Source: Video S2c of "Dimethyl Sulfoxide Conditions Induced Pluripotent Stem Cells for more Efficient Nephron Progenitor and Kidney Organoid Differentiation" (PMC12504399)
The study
The authors treat human induced pluripotent stem cells (hiPSCs) with a low dose of dimethyl sulfoxide (DMSO) for 24 h before starting kidney organoid differentiation, and test what this does to the cells and to the later differentiation.

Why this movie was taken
It is one of three matched brightfield time-lapses of colonies of the LUMC hiPSC line (untreated, 1% and 2% DMSO); this one should be 2%. The cells were seeded singly on Geltrex-coated plastic, and DMSO was added in mTeSR Plus medium on the third day of culture. There is no fluorescent marker. One panel; it looks stitched from several fields, so the straight or wavy brightness steps and black edges are imaging artefacts. The supplement states one image every 20 min over 24 h, but the file has 142 frames, more than that gives, so the frame interval is uncertain. No clock or scale bar.

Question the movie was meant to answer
How do the number, shape and arrangement of hiPSC colonies behave over time during DMSO exposure?

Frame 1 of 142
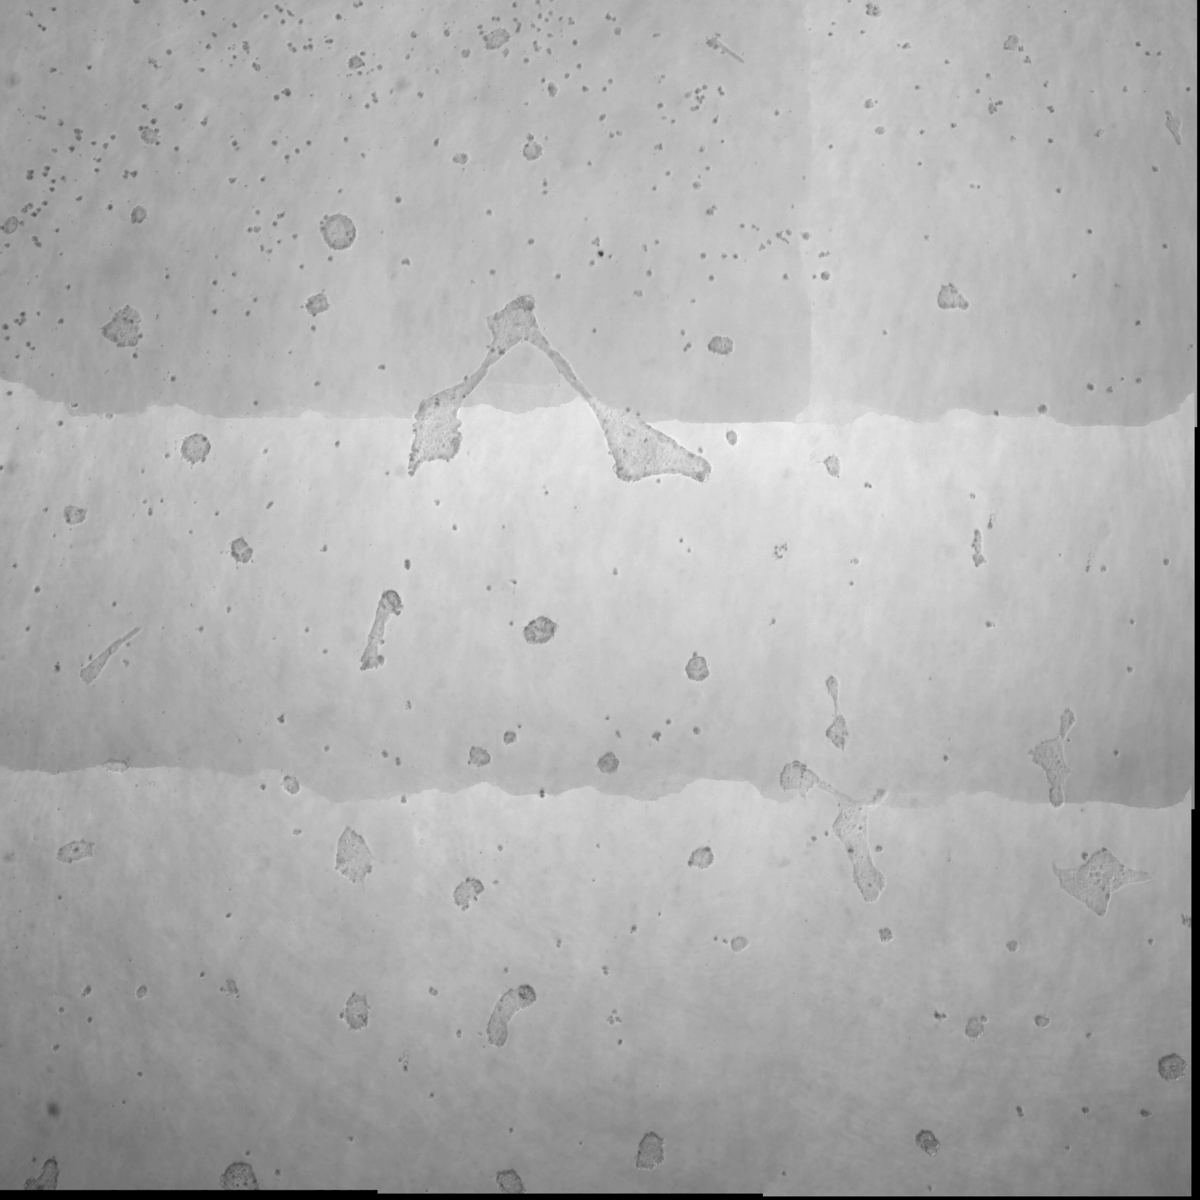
Human induced pluripotent stem cells grow as epithelial-like colonies: E-cadherin junctions hold neighbours together, integrins grip the Geltrex, and actomyosin tension pulls the colony edge inward against the spreading of rim cells. Singly seeded cells reach this state by dividing and by crawling into one another, so a colony need not be a clone. The experiment asks how DMSO, probably 2% here, shifts this balance of division, adhesion, contraction and survival. In other work, low-percent DMSO slows cell cycling, often in G1, and alters actin and adhesion.

At this starting point the culture is sparse, with most colonies small and separated by bare matrix. Many are compact and rounded with scalloped rims, suggesting that cohesion dominates over spreading. Others are stretched: the largest consists of three cell sheets joined by two narrow, taut bridges, and several smaller colonies are dumbbell-shaped or drawn into points. The straight, concave edges between anchored corners suggest sheets under tension, either after neighbouring colonies met or while one is being pulled apart; a single frame cannot tell which. The scattered small round bodies, densest in one corner, are probably single cells that failed to spread or died, along with debris. No DMSO effect can be judged yet.

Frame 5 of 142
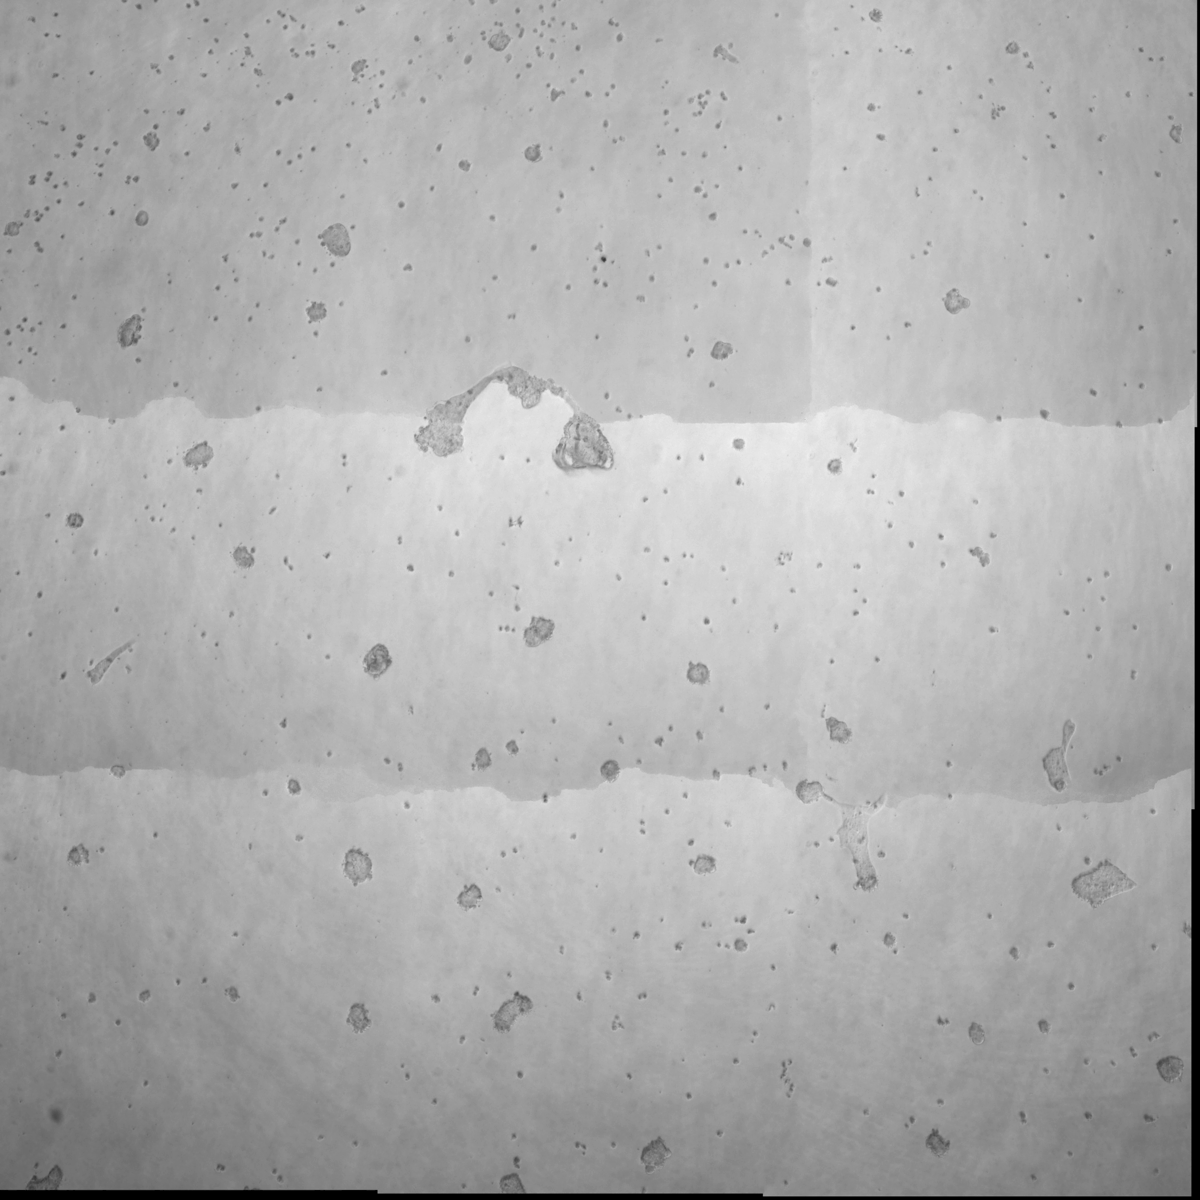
The stretched colonies are contracting: actomyosin tension, carried from cell to cell through their junctions, is overcoming their grip on the Geltrex. In the largest colony the failure is abrupt. Within the first frame step the long tip of one outer sheet lets go and curls into a thick fold, and the apex sheet rolls up too, while the bridges stay taut. The apex is then dragged toward the outer sheets. By now the bridge to the folded sheet has thinned to a strand and the apex has a ragged rim, so the load has probably been redistributed or partly released.

The same shift occurs elsewhere: a dumbbell colony and a smaller tailed one round up, and the pointed colony loses its corners. Already compact colonies change little. This confirms that the stretched shapes were under tension. The untreated colonies of this line do the opposite over their first frames, flattening and pushing out points, so a medium change common to all wells is an unlikely sole cause and DMSO becomes the likelier one. Small bodies also appear across bare matrix, far from any colony (about 200 isolated ones at frame 1, 300 now). The untreated well gains them as well, so they are probably floating cells and debris settling rather than cells shed under DMSO.

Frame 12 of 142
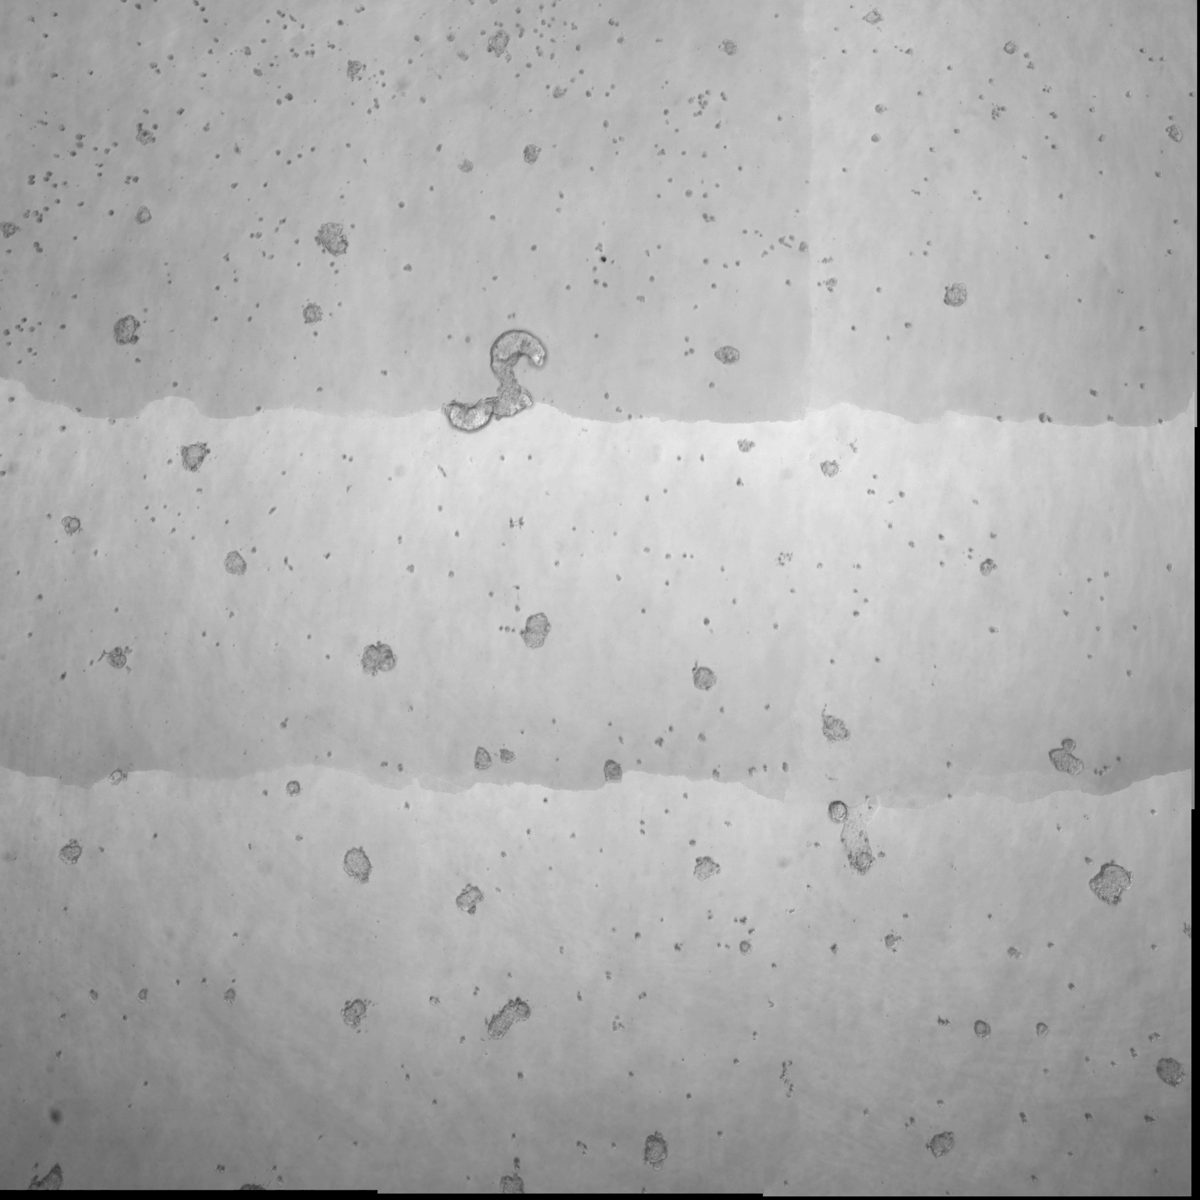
The large colony's junctions prove stronger than its grip on the matrix: the thin strand holds, and the folded outer sheet, not the bridge, gives way. In one frame step that sheet detaches and is reeled in against the apex, so my earlier suggestion that the load had partly dissipated was at least incomplete. The pull then shifts to the opposite sheet, which peels off at frame 7 and is folded by frame 8. The colony's footprint has more than halved since the start. From frame 10 its position barely changes, and the first folded sheet reopens into a thick-rimmed hook, as expected once most tension is spent. Curling of freed sheets probably reflects stronger actomyosin contraction on one face, usually the apical one.

Smaller colonies follow the same rule. The spindle-shaped colony collapses into a ragged cluster, one with a tail balls that tail up, the cornered one becomes compact, and a round lobe is drawn by its tether onto the thin sheet it was joined to. Contraction gathers parts that were already linked; I see no separate colonies fuse. Untreated colonies flatten over the same frames and the 1% ones contract less, so the response grades with dose, though each dose is one well.

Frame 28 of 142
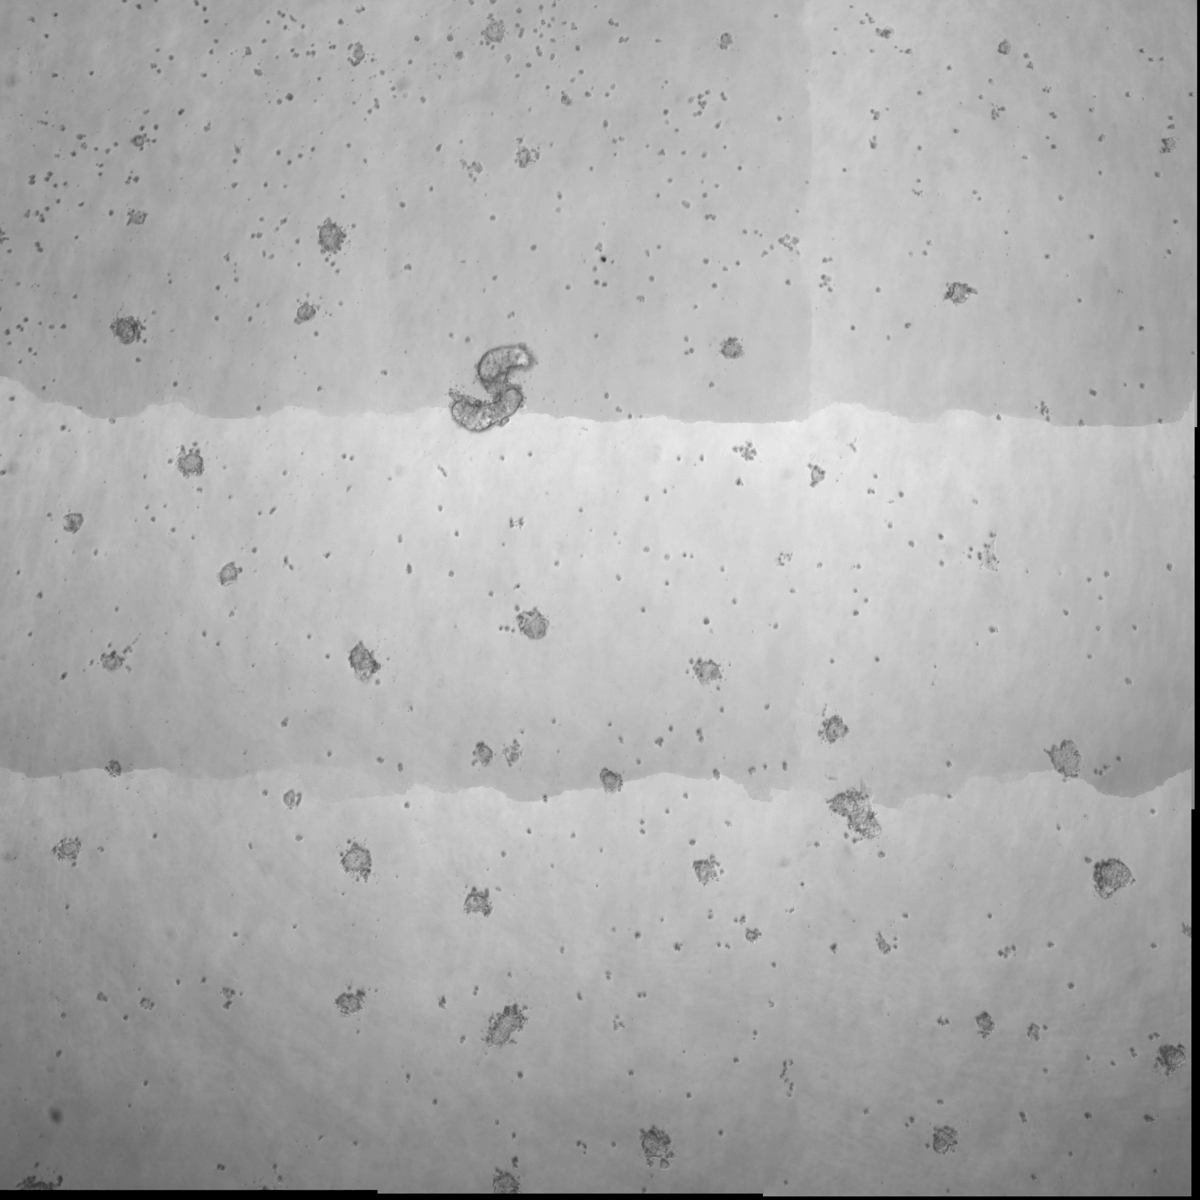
Cohesion is now failing at the rims, and small colonies suffer most. Colonies that were smooth and compact become ragged and fringed with small round bodies, and several of the smallest loosen into clusters of separate rounded cells. The change builds gradually across the field, unlike the earlier abrupt peeling. Weakened E-cadherin junctions, or rim cells rounding up and dying, would both produce this; the loosened cells look rounded rather than spread, so active migration outward seems less likely. Small colonies have more edge per cell and fewer neighbours, which may explain their vulnerability. Death cannot be confirmed without a marker. Untreated colonies of this line carry some round bodies too, but on flat, spreading sheets, so rounding up by itself is not specific to DMSO, whereas a dense ball with a ragged fringe is seen only with it.

Contraction continues alongside. The large colony's hook folds down onto the other sheets, mostly by frame 20, leaving a thick S-shaped mass, so I was premature in calling its tension mostly spent. Its outer rim stays smooth, but bodies begin to collect in its notch from about frame 24. The tethered round lobe fuses with its sheet by about frame 17, but the joined colony becomes ragged rather than rounding up.

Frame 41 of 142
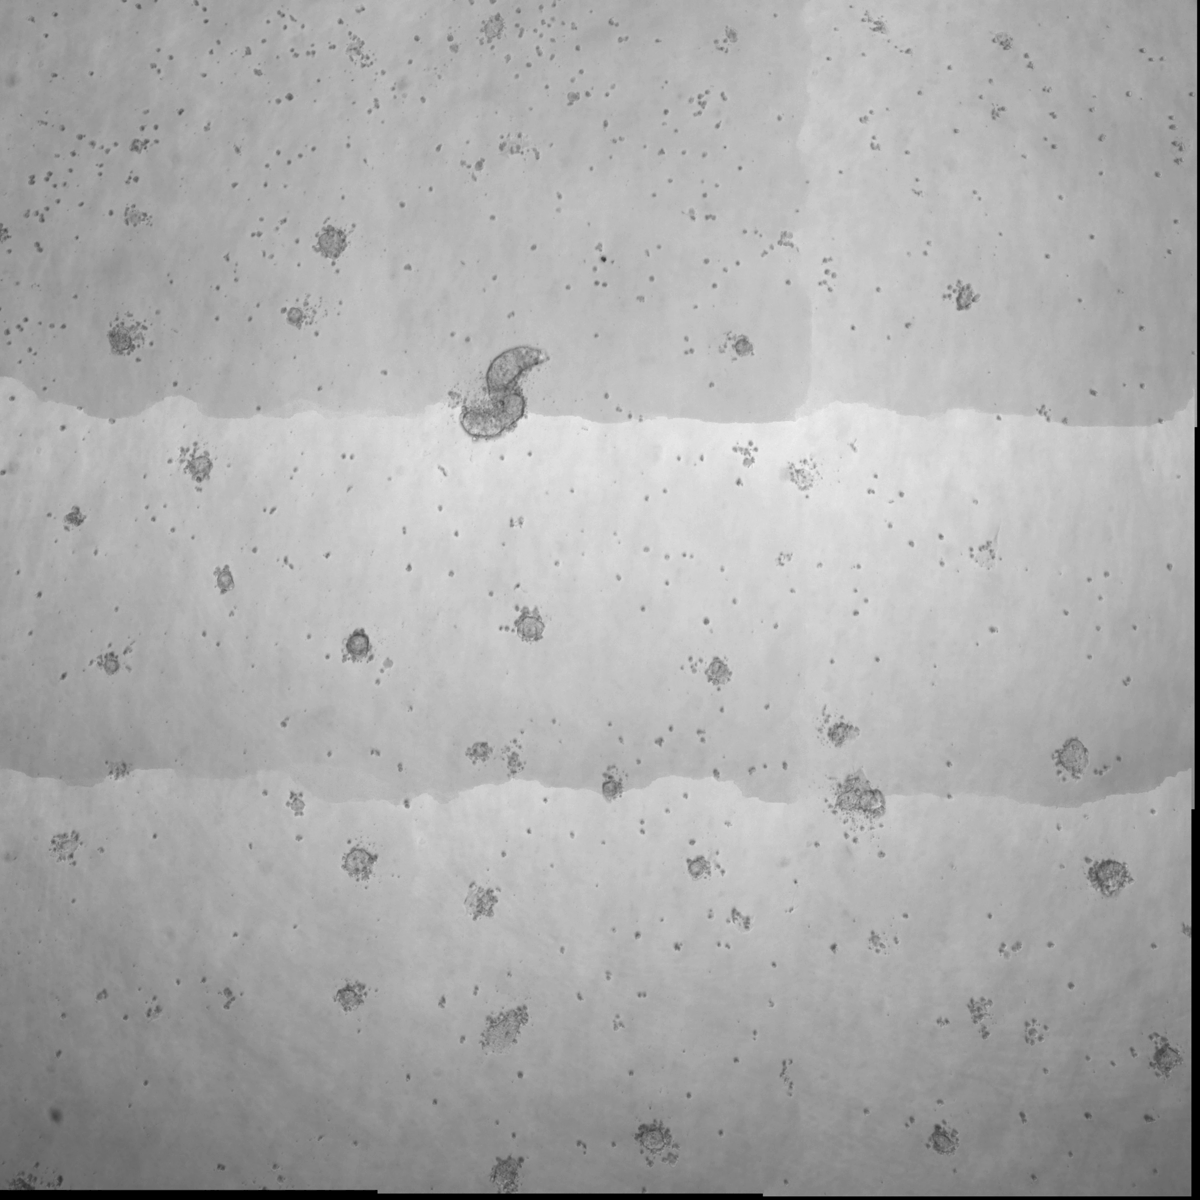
Surviving cohesion is now sorting colonies into compact cores and loose cells. Medium-sized colonies pull into rounder centres and leave a halo of rounded cells: one dense colony shifts as it rounds up, mostly by frame 35, stranding a small clump behind it, and the big ragged colony gathers part of itself into a tight ball. Cells that keep strong junctions would contract together and exclude poorly attached or dying neighbours. Several small colonies form no core and loosen into open clusters. Their cells stay close by, which again argues against active migration, although weakened adhesion and death remain indistinguishable here.

The largest colony stays cohesive. Its thick S gradually reshapes into two smooth-edged lobes joined at a neck, the upper one straightening into a crescent. It is not spared shedding, because the cloud of round bodies in its notch keeps thickening, but its outer rim remains unbroken. This links size to survival of the sheet more than to absence of loss. Smooth outlines probably reflect continuous junctions and cortical tension.

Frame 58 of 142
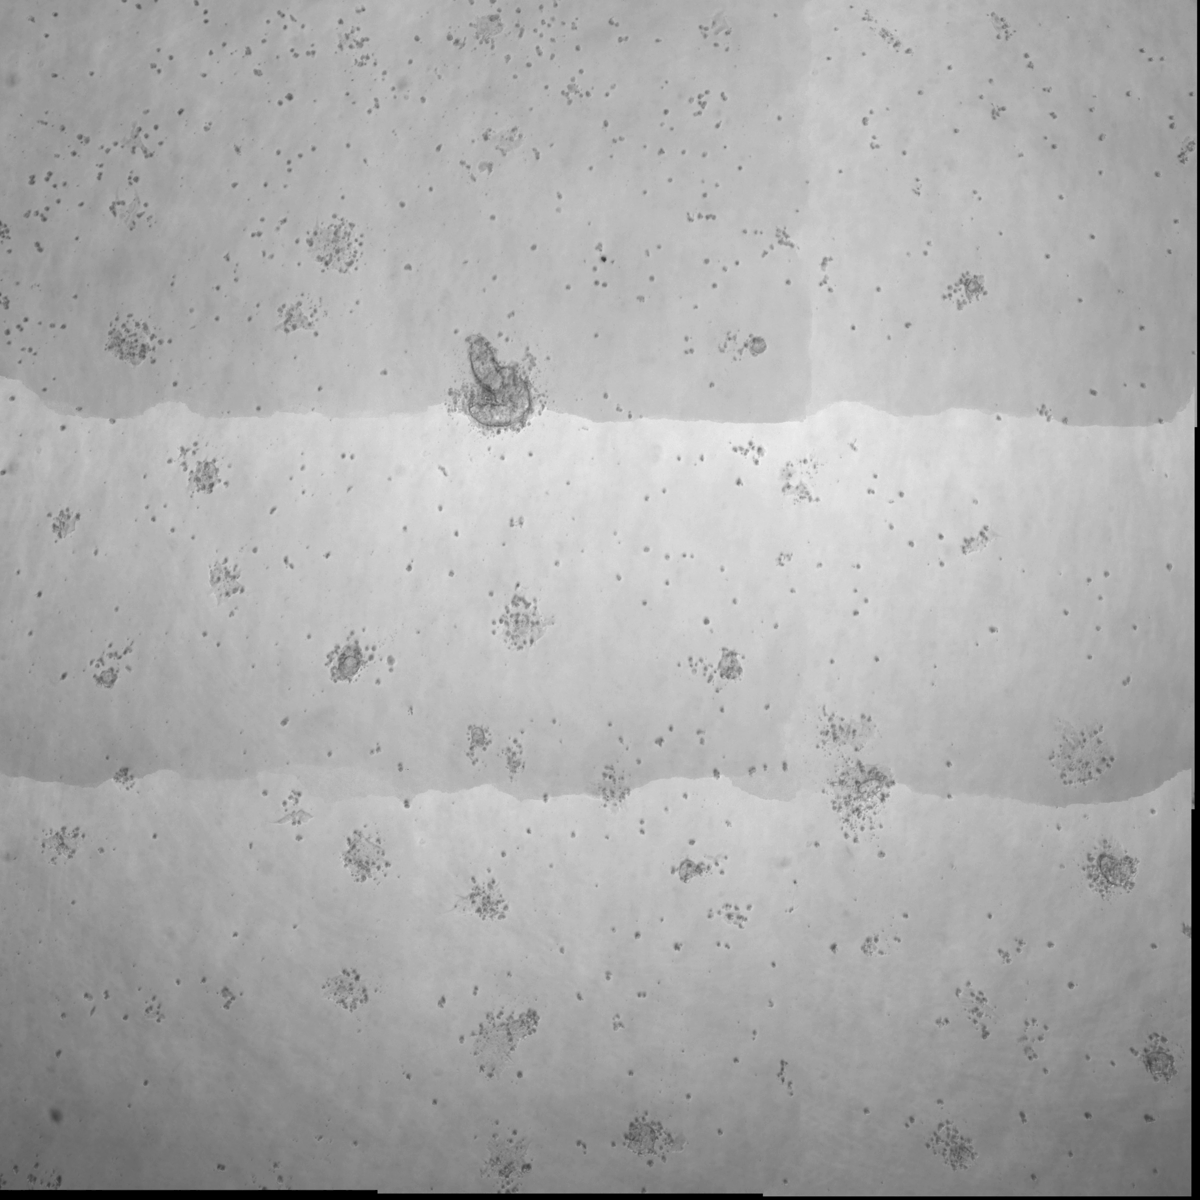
Compact cores are now flattening back onto the Geltrex: contraction is giving way to re-spreading, so the sorting I described was only a temporary state for many colonies. Several medium-sized colonies that had been dense balls widen, most of them between about frames 47 and 55. At the edge of one, a thin pale sheet and a short process push onto bare matrix, while dark rounded cells stay on and around it. In brightfield such flat cells are nearly invisible, so the patchy look reflects rounded cells left on a spreading layer more than junctions giving way. That colony's footprint grows about 40% from frame 41. Rounding or death would not produce a thin advancing edge, so integrin grip and protrusion have probably recovered in living cells. The rounded cells may be dying or poorly attached; brightfield cannot say. A few colonies keep a core, including one small smooth ball that has pulled away from its loose cells.

The largest colony still holds together and keeps a smooth outer rim. Its crescent lobe swings upright, then tips to the other side, folding into the lower lobe. Loose cells, already in its notch, spread around the rest of it from about frame 50. Untreated colonies are spread sheets carrying rounded cells at this point, so these are approaching that form.

